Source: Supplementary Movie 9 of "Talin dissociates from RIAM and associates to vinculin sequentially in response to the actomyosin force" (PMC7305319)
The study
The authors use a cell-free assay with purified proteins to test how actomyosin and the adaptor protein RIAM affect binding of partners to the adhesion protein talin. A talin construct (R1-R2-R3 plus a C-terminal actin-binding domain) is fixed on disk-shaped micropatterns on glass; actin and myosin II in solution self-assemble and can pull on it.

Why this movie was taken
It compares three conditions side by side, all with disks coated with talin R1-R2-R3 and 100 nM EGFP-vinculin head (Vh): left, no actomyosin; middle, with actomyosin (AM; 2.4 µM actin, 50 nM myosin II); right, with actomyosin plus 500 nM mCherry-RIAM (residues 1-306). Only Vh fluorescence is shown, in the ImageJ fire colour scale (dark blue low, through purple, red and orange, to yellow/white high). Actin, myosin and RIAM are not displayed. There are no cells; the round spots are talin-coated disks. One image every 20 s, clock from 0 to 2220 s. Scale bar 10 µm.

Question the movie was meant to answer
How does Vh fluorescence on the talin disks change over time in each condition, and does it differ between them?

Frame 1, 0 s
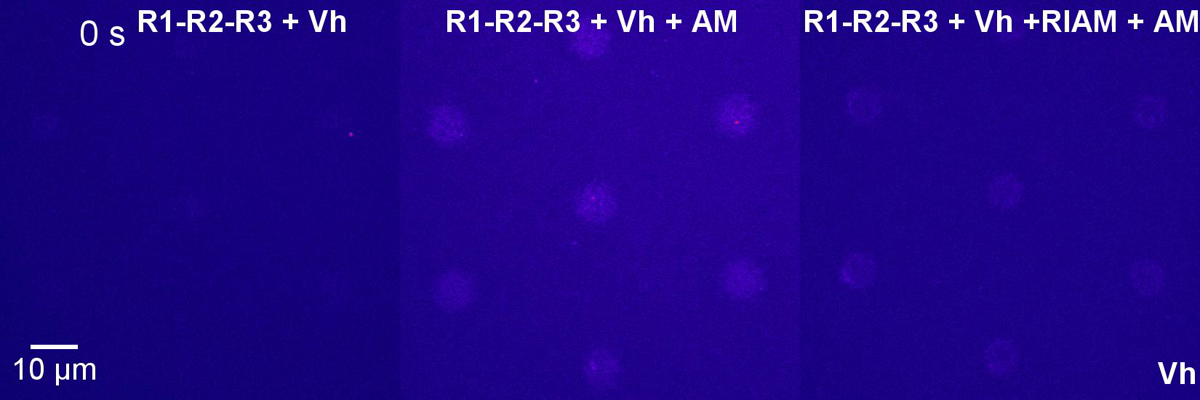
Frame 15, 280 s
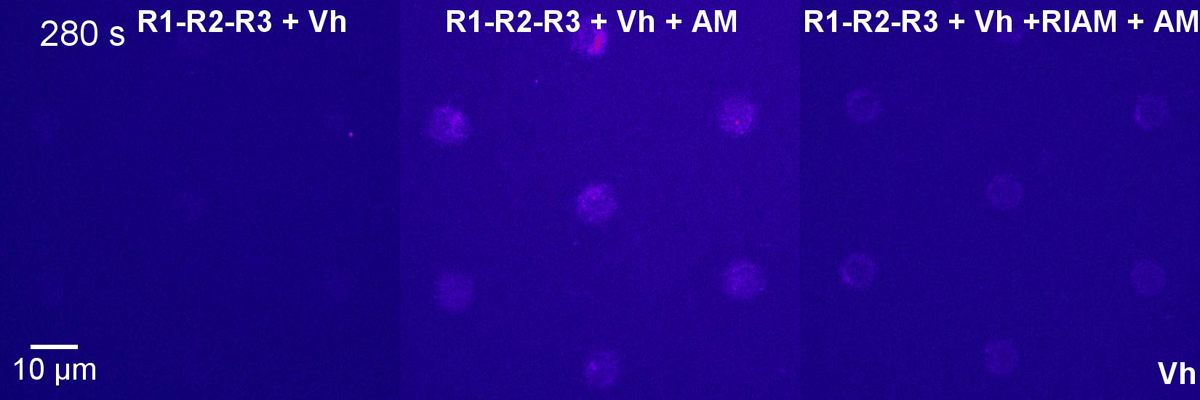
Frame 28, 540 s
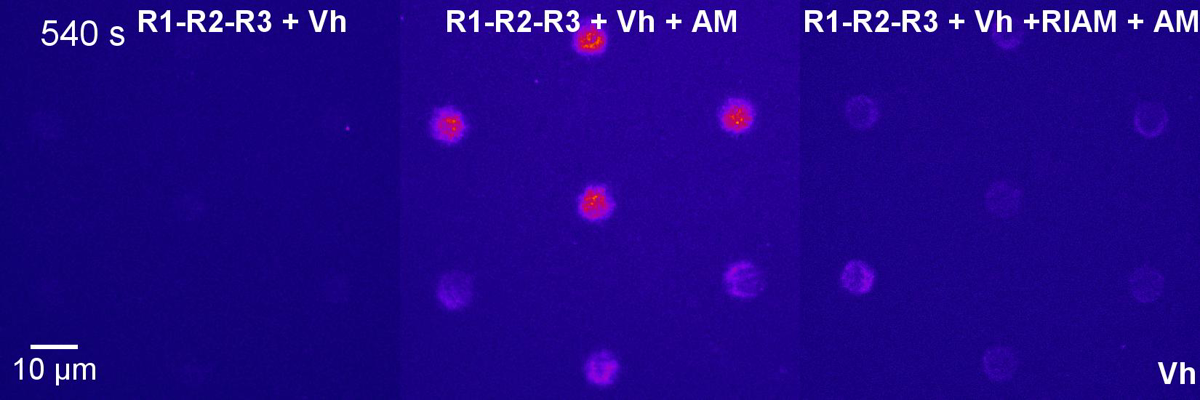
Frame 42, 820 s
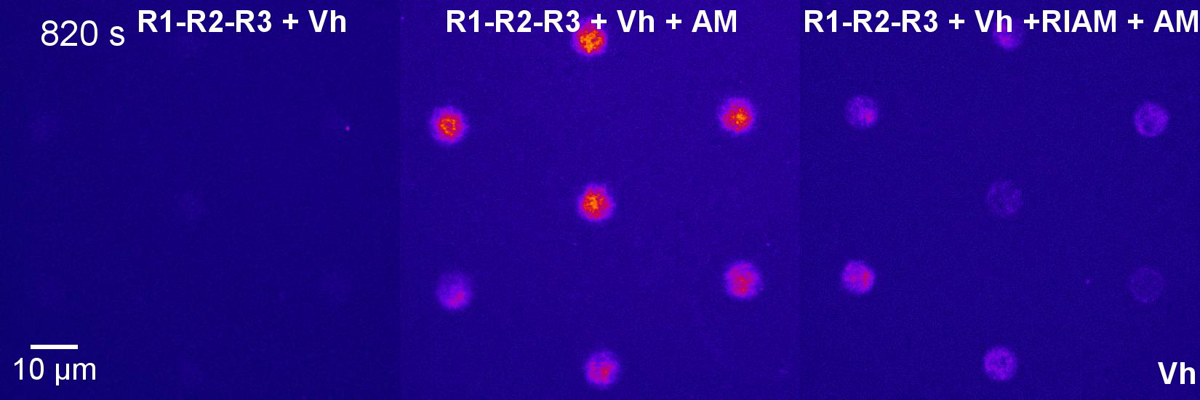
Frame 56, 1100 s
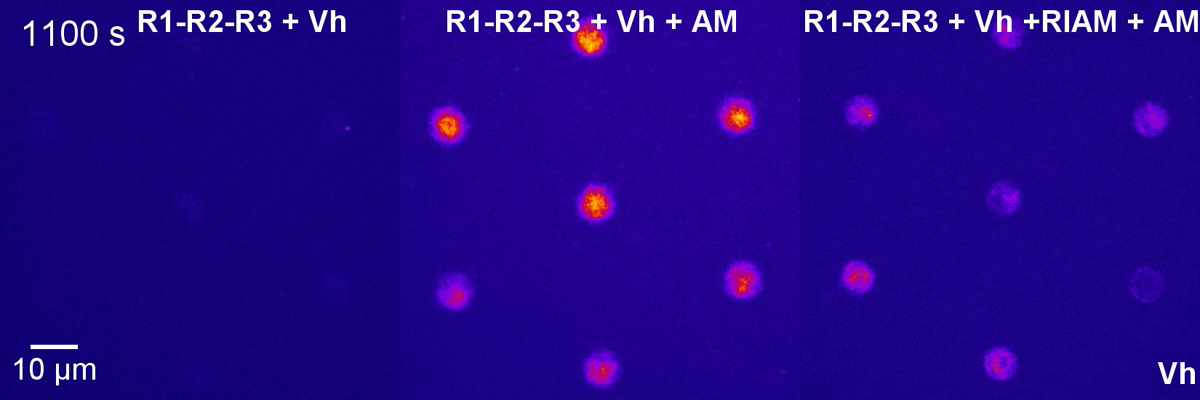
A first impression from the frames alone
Vh first forms arcs, crescents or a ring, then fills the disk interior within about 1-3 minutes. Seen: the upper-right actomyosin disk has a crescent around a dim pocket at 380 s and a dense centre by 440-500 s. The lower-right disk carries nested curved streaks at 440-560 s that give way to a filled disk by about 620-680 s. The leading RIAM disk forms a rim ring at 380-440 s and then fills inward. Inference: actin bundles may first run around the disk edge, load talin along them, then contract or reorganise inward. The sequence would make Vh a readout of network geometry, and its presence with RIAM suggests that RIAM slows a shared programme.

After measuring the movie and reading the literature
Vinculin often binds disk edges first, tracking actin
On small talin-coated spots pulled by actin and myosin, vinculin brightened at the edge before the middle in 11 of 12 spots of this movie, and in sister movies its early pattern matched the actin pattern in 16 of 19 spots, but why the edge comes first is untested.

What is untested comes first. Movie 9 does not show actin, talin or force, and I had no time-resolved movie with myosin blocked. The observation can be checked here; its cause cannot.

The observation holds for all three named disks. The upper-right actomyosin disk shows a crescent at about 360-420 s, the lower-right one nested arcs at 460-560 s, and the lower-left RIAM disk a ring at 360-480 s; each then fills. Rim/centre ratios rise from 0.80 to 1.16, 0.74 to 1.15 and 1.60 to 2.61, then fall to about 0.5. Across the movie, rim onset precedes centre in 11 of 12 disks. The stated 1-3 minutes fits only 4 of 11 disks; the others take up to 8 minutes. Five of five disks without actomyosin in Movie 1 show no transient ring.

Repeats are uneven. Movie 7 is rim-first in 7 of 7 disks. Movie 1 shows a clear ratio rise in 4 of 6, but by simple threshold its centres cross first in 6 of 6, because vinculin head (Vh) binds slowly without force there. Movie 10 starts with a ratio above 1 in 12 of 12, two barely, with timing ties at 60 s sampling. Movie 2, with R11 talin, does not repeat it: ratios stay below 1 in 6 of 6.

What repeats better is the match to actin. The early angular pattern of Vh beats every rotated comparison in 16 of 19 disks with labelled actin. In Movie 1 strips actin arcs come first; in Movie 7 actin leads in 3 of 7 and ties in 4. Actin rings later become central stars. RIAM bound to talin is centre-bright in 7 of 7 disks at the start of Movie 7, so a talin ring is unlikely there.

The best reading is that Vh marks where actomyosin first engages talin, often the edge. Whether actin contracts inward or assembles separately in the centre is open. That force opens talin rests on the paper's non-spatial myosin control. RIAM slowing a shared programme is not supported: Movies 9 and 10 disagree in direction.

The source paper reports the order in disk means and shows rings in Figs 2a and 5 without comment in the text I read. What remains new is the within-disk measurement. An earlier paper from the same assay could not be opened, so prior description remains possible.

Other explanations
1. Ring-shaped talin coating, about 8%: against, RIAM centre-bright 7/7 in Movie 7 and no ring in 5/5 no-AM disks. For, rim bias from frame 1 in Movie 9's RIAM disks, whose talin was not imaged.
2. Actin bleed-through or Vh sticking to actin, about 4%: against, no actin label is listed for Movie 9, Vh lags actin in Movie 1 strips, and Vh does not mark bright cables between disks. For, onset ties in 4/7 disks of Movie 7.
3. Edge access by diffusion, about 6% for Vh: against, arcs are one-sided and match actin in angle. Actin or myosin could still arrive edge-first this way.
4. Focus or drift artefact, about 2%: disks in one field peak at different times (280-540 s), drift corrected.
5. Central actin assembling later without contraction: fits the same data; not excluded.
6. RIAM protecting the centre longer than the rim: possible, untested.

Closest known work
Nearest opened: PMC7305319 (source). Same: Vh follows actomyosin in time on these disks, averaged per disk, and rings are visible in Figs 2a and 5. Left as new: the counts and the angular match inside single disks.
PMC12757075 (opened by word search only): actomyosin-dependent partner recruitment spreading along alpha-catenin hexagon edges; related assay, different adaptor and geometry; no rim-to-centre sequence found in the passages read.
PMC11532549 (abstract in search only): talin-vinculin actin assembly, not spatial on disks.
Source refs 21/22 (the earlier full-length talin assay) are the likeliest place for a prior description of actin rings; the id I tried from memory, PMC3959206, was not in the open collection, so prior description cannot be ruled out.

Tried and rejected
- Per-frame centring: wandering centres on faint disks, no rise in AM upper-left; replaced by one drift per field.
- Fixed Vh thresholds in Movie 1: centre first in 6/6, driven by slow force-free binding of a centre-bright disk; reported as against, not used for timing.
- Rim-first as a general rule for R11: rejected by Movie 2.
- Edge-first RIAM loss as a main claim: held back because of saturation and drift. The late actin ratio of Movie 4 BR (-1.16) is invalid because cables enter its background region.
- RIAM as a slower shared programme: not separable from chamber timing.
- Intended R7-R8 control: I opened MOESM7, which is Movie 4; Movie 3 stayed unopened.

